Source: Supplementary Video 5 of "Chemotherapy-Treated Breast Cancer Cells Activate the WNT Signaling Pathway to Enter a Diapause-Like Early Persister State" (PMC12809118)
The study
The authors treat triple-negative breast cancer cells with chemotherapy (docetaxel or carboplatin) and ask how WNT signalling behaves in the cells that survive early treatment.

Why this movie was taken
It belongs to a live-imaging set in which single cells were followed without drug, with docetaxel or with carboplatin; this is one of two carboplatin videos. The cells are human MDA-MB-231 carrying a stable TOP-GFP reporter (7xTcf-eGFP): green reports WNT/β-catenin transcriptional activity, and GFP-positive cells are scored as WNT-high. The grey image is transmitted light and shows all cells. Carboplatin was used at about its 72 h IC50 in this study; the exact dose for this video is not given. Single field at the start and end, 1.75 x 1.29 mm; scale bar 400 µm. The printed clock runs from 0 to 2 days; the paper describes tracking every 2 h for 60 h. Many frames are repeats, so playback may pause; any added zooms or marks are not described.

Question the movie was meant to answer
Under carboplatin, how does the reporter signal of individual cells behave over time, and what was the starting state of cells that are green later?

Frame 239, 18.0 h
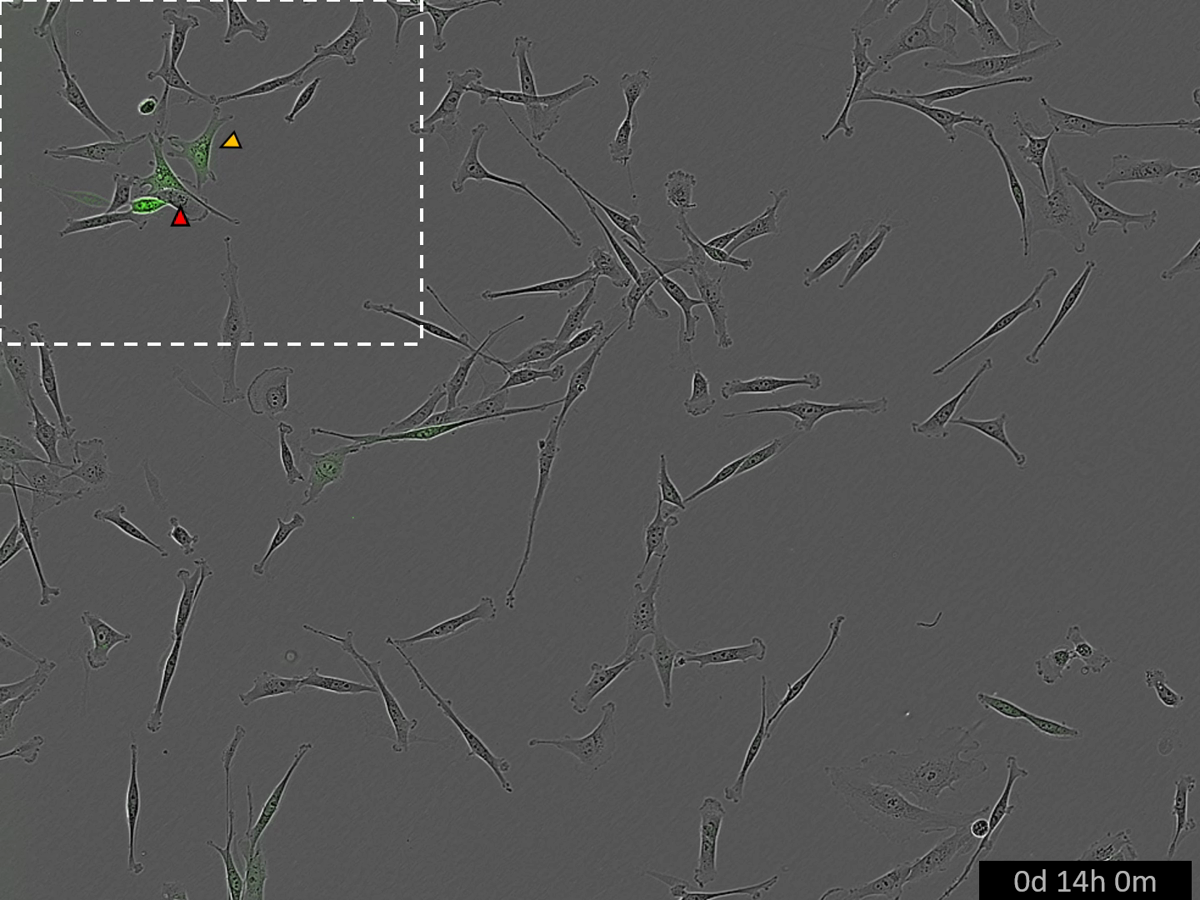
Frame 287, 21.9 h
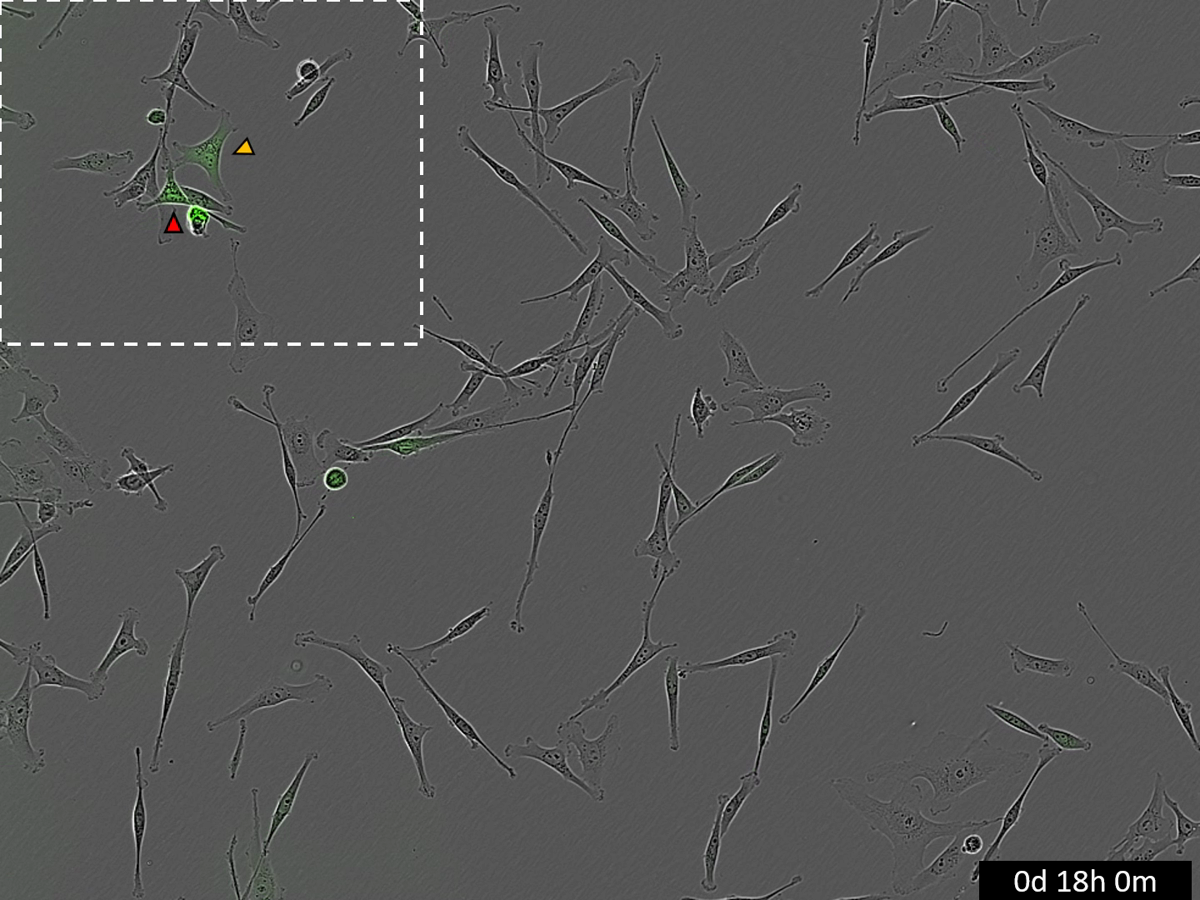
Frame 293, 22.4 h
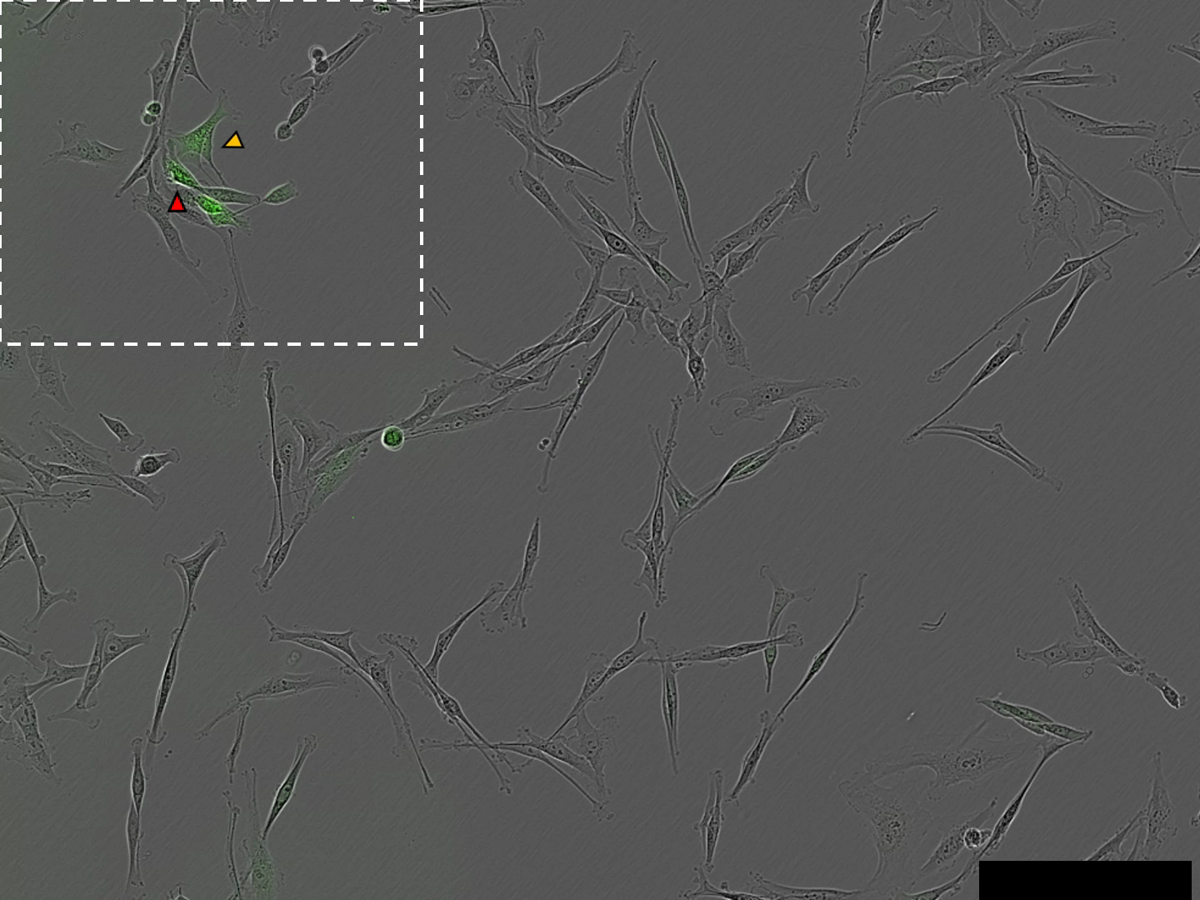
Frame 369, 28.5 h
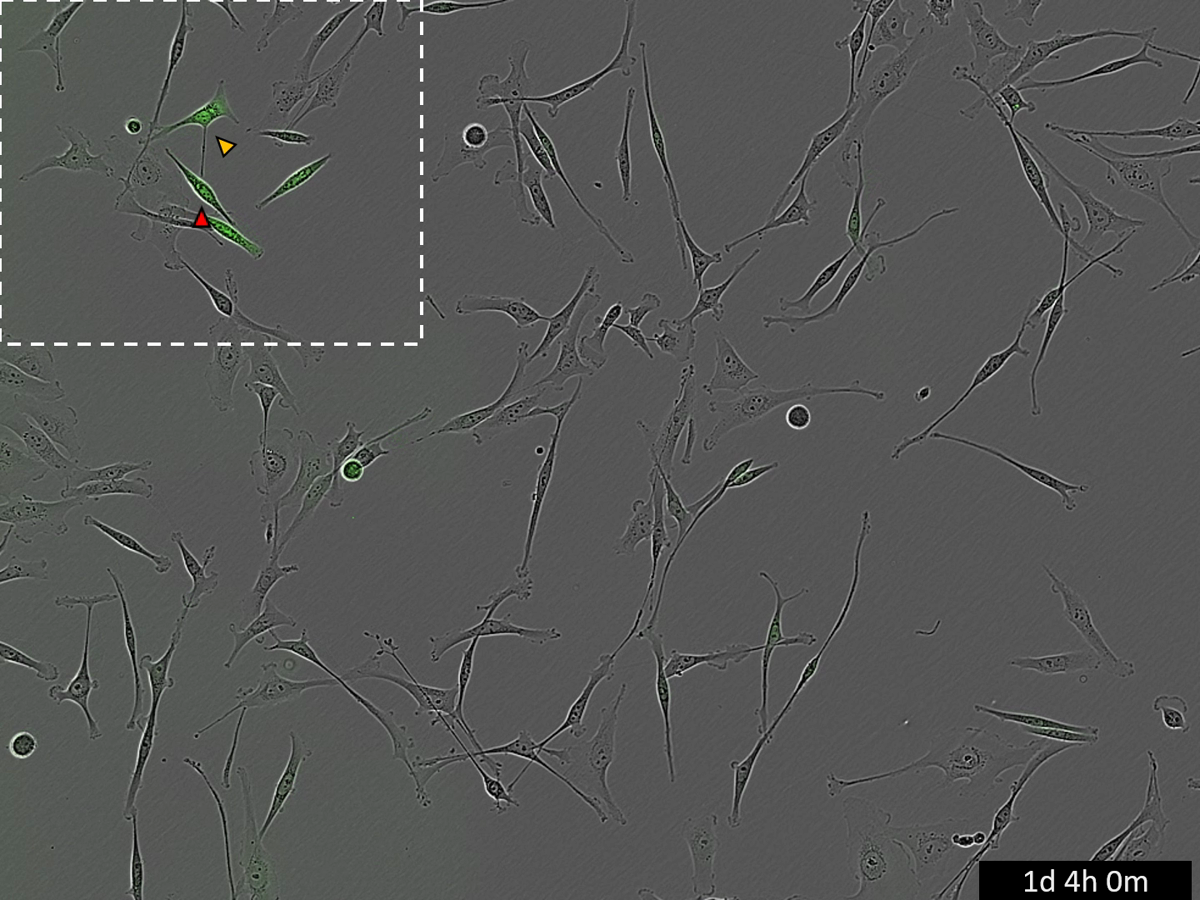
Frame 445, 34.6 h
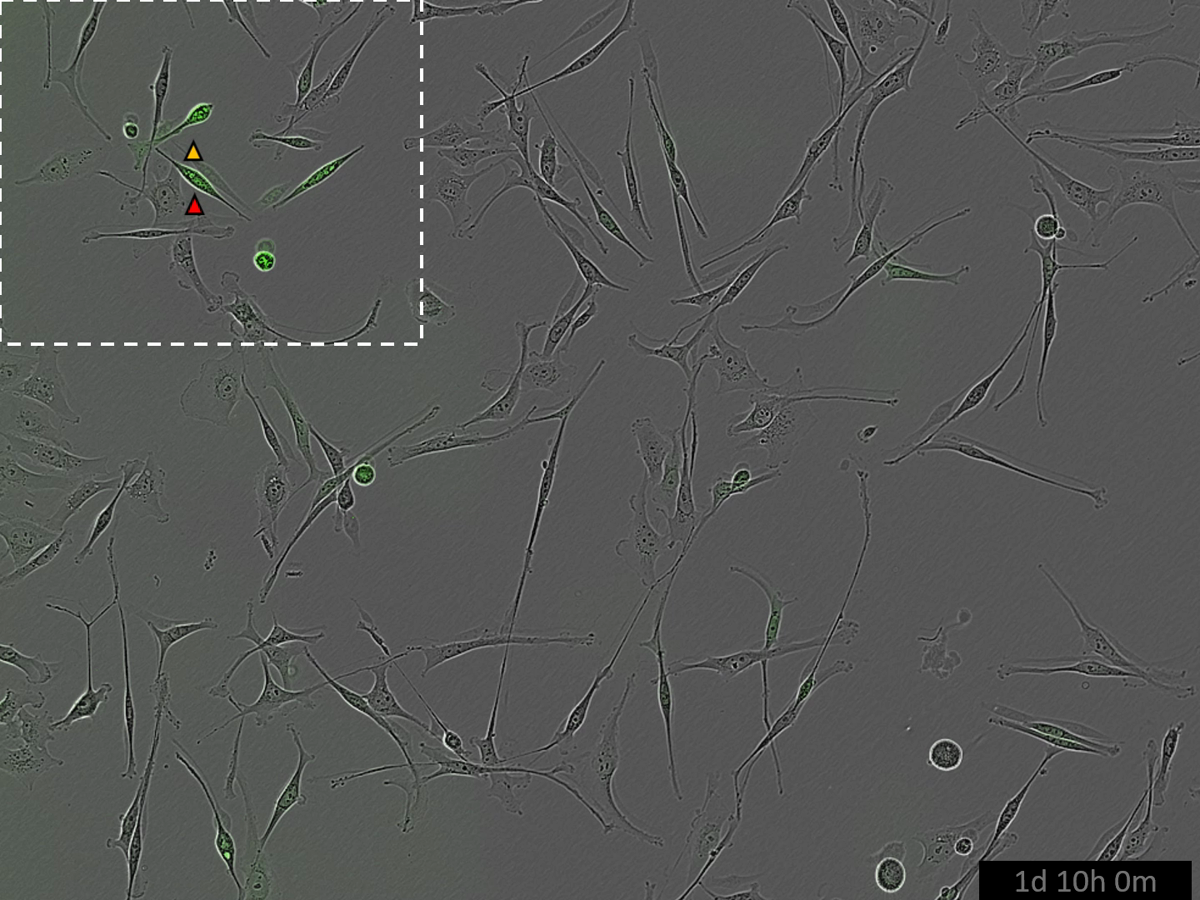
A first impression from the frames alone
A spindle pair rises from at or near background to lasting weak TOP-GFP under carboplatin. Seen: the pair is at or near background through about 8-10 h by the printed clock. It becomes detectable by 14 h without compacting, strengthens to about 40 h (partly because one cell rounds) and stays positive to 48 h. Inference: TCF-driven transcription rose after time zero, in contrast to the marked pair, which was positive from the start. Both neighbours rise together, which suggests sisters sharing an inherited state or a local cue. Caveats: a trace of tint may already be present at the start, and the background later rises on this side of the field.

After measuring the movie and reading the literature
Two pairs of dark cells turn green
In a carboplatin movie chosen to show cells that were green from the start, two of five examined pairs of breast cancer cells went from dark, or too faint to see, to clearly green over about 30 hours, a route the paper already reports as the most common one.

What cannot be tested here comes first. There is no raw fluorescence, mutant-site reporter, short-lived GFP or pathway inhibitor, and too few sister pairs for statistics. So the pixels can show that green rises; they cannot show that TCF drove it, that carboplatin caused it, or that sisters inherited it.

Of five green pairs I examined in this field, two start at background and rise, and three were green at time zero. The reader's location does not single out one pair. The best match in timing and rounding is two adjoining spindles at mid-height. Their summed signal stayed near one compression step through 12 h, was 2031 at 14 h, 5286 at 30 h and about 7000-8000 by 34-44 h. Cell-free ground nearby was close to zero. One cell was round only by about 36 h, after most of the rise. The literal lower-left pair fails the claim: it was green at 0 h and lies in growing haze.

In the second pair, a dark mother divides at about 8 h. Both presumed daughters then rise, to about 10000 by 42 h, without rounding. One daughter is assigned by elimination across a missing time point. Early values wobble (818 at 12 h, 388 at 14 h), and a neighbour that stayed faint read 1027 at 14 h, so the onset is secure only from 16-22 h. A touching cell was at background at five of five checked times. Against a purely lineage reading, a third cell near the first pair also turned faintly green. One probable sister pair decides nothing.

The compressed video could hide up to about 4000 units in a pair at the start, so the real rise might be only twofold. 'WNT-low at the start' is safer than 'negative'.

The same route occurs in the authors' marked cells in Videos 2, 4 and 6, including without drug. The paper counts it: 55 of 100 late-green cells under carboplatin and 34 of 100 untreated. The finding is therefore an unmarked example of a published result. By eye, the paper's carboplatin curve rises only from about 45 h, later than these pairs; it is normalised to confluency, so the two are not directly comparable.

What is left is the paired timing. Sister agreement in fate under cisplatin is known, and for this reporter I found no passage on it in the source paper. Many sister pairs, compared with equally close unrelated pairs in the raw images, would settle it.

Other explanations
1) Rounding or thinning concentrates the signal: contributes late in D; B never rounds. About 0.1 as main cause.
2) Left-side haze: real (about 4 units at x<150) and confounds A, near zero at D and B. About 0.03.
3) Signal present at 0 h but hidden below the first visible chroma step (3-4 units): my estimate is up to about 2000 units per cell, so up to about 4000 for a pair. The true rise could then be only about twofold. About 0.35.
4) Stable GFP accumulating at constant low transcription when dilution by division slows: 0.25. Overlaps with 3.
5) Autofluorescence of stressed cells: about 0.05; many rounded cells look colourless and the reporter-less control looks non-green.
6) Tracking swap: D's cells sit in a chain of three, all dark at 8-10 h, so the start state holds. About 0.2 for one daughter of B.

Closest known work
Nearest: PMC12809118 (source, opened): same cells, drug and low-to-high route, 55 of 100. Left as new: only that both members of two adjoining pairs rise together, with one probable sister pair.
PMC6299096 (opened): sister HCT116 cells share death or survival under cisplatin about 80% of the time against about 53% if independent, not explained by proximity. Same question of sister agreement under a platinum drug; readout is fate, not WNT reporter.
PMC8340846 (opened): raised WNT activity in carboplatin-resistant TNBC cells with the 7TGP reporter; established resistance, not early live induction.
PMC6418128 (abstract only): transcription correlated and often synchronous between sister mouse ES cells, with no mention of drug.

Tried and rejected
Pair A as de novo: rejected, green at 0 h. Pair C (970-1115, 670-770): green at 0 h, dips from 4831 to 2708 by 8 h, then 8476 at 48 h. The chained pair: green at 0 h. Cross-fade blending: avoided by using settled frames. Two lower cells as a dark sister pair to contrast with B: not used, because their ancestry was not tracked and one read 1027 at 14 h. Field-wide object counts (main 18 to 60, untreated 7 to 25, Video 3 13 to 56, Video 6 9 to 59) are thresholded on compressed video, not normalised to cell number, so context only.

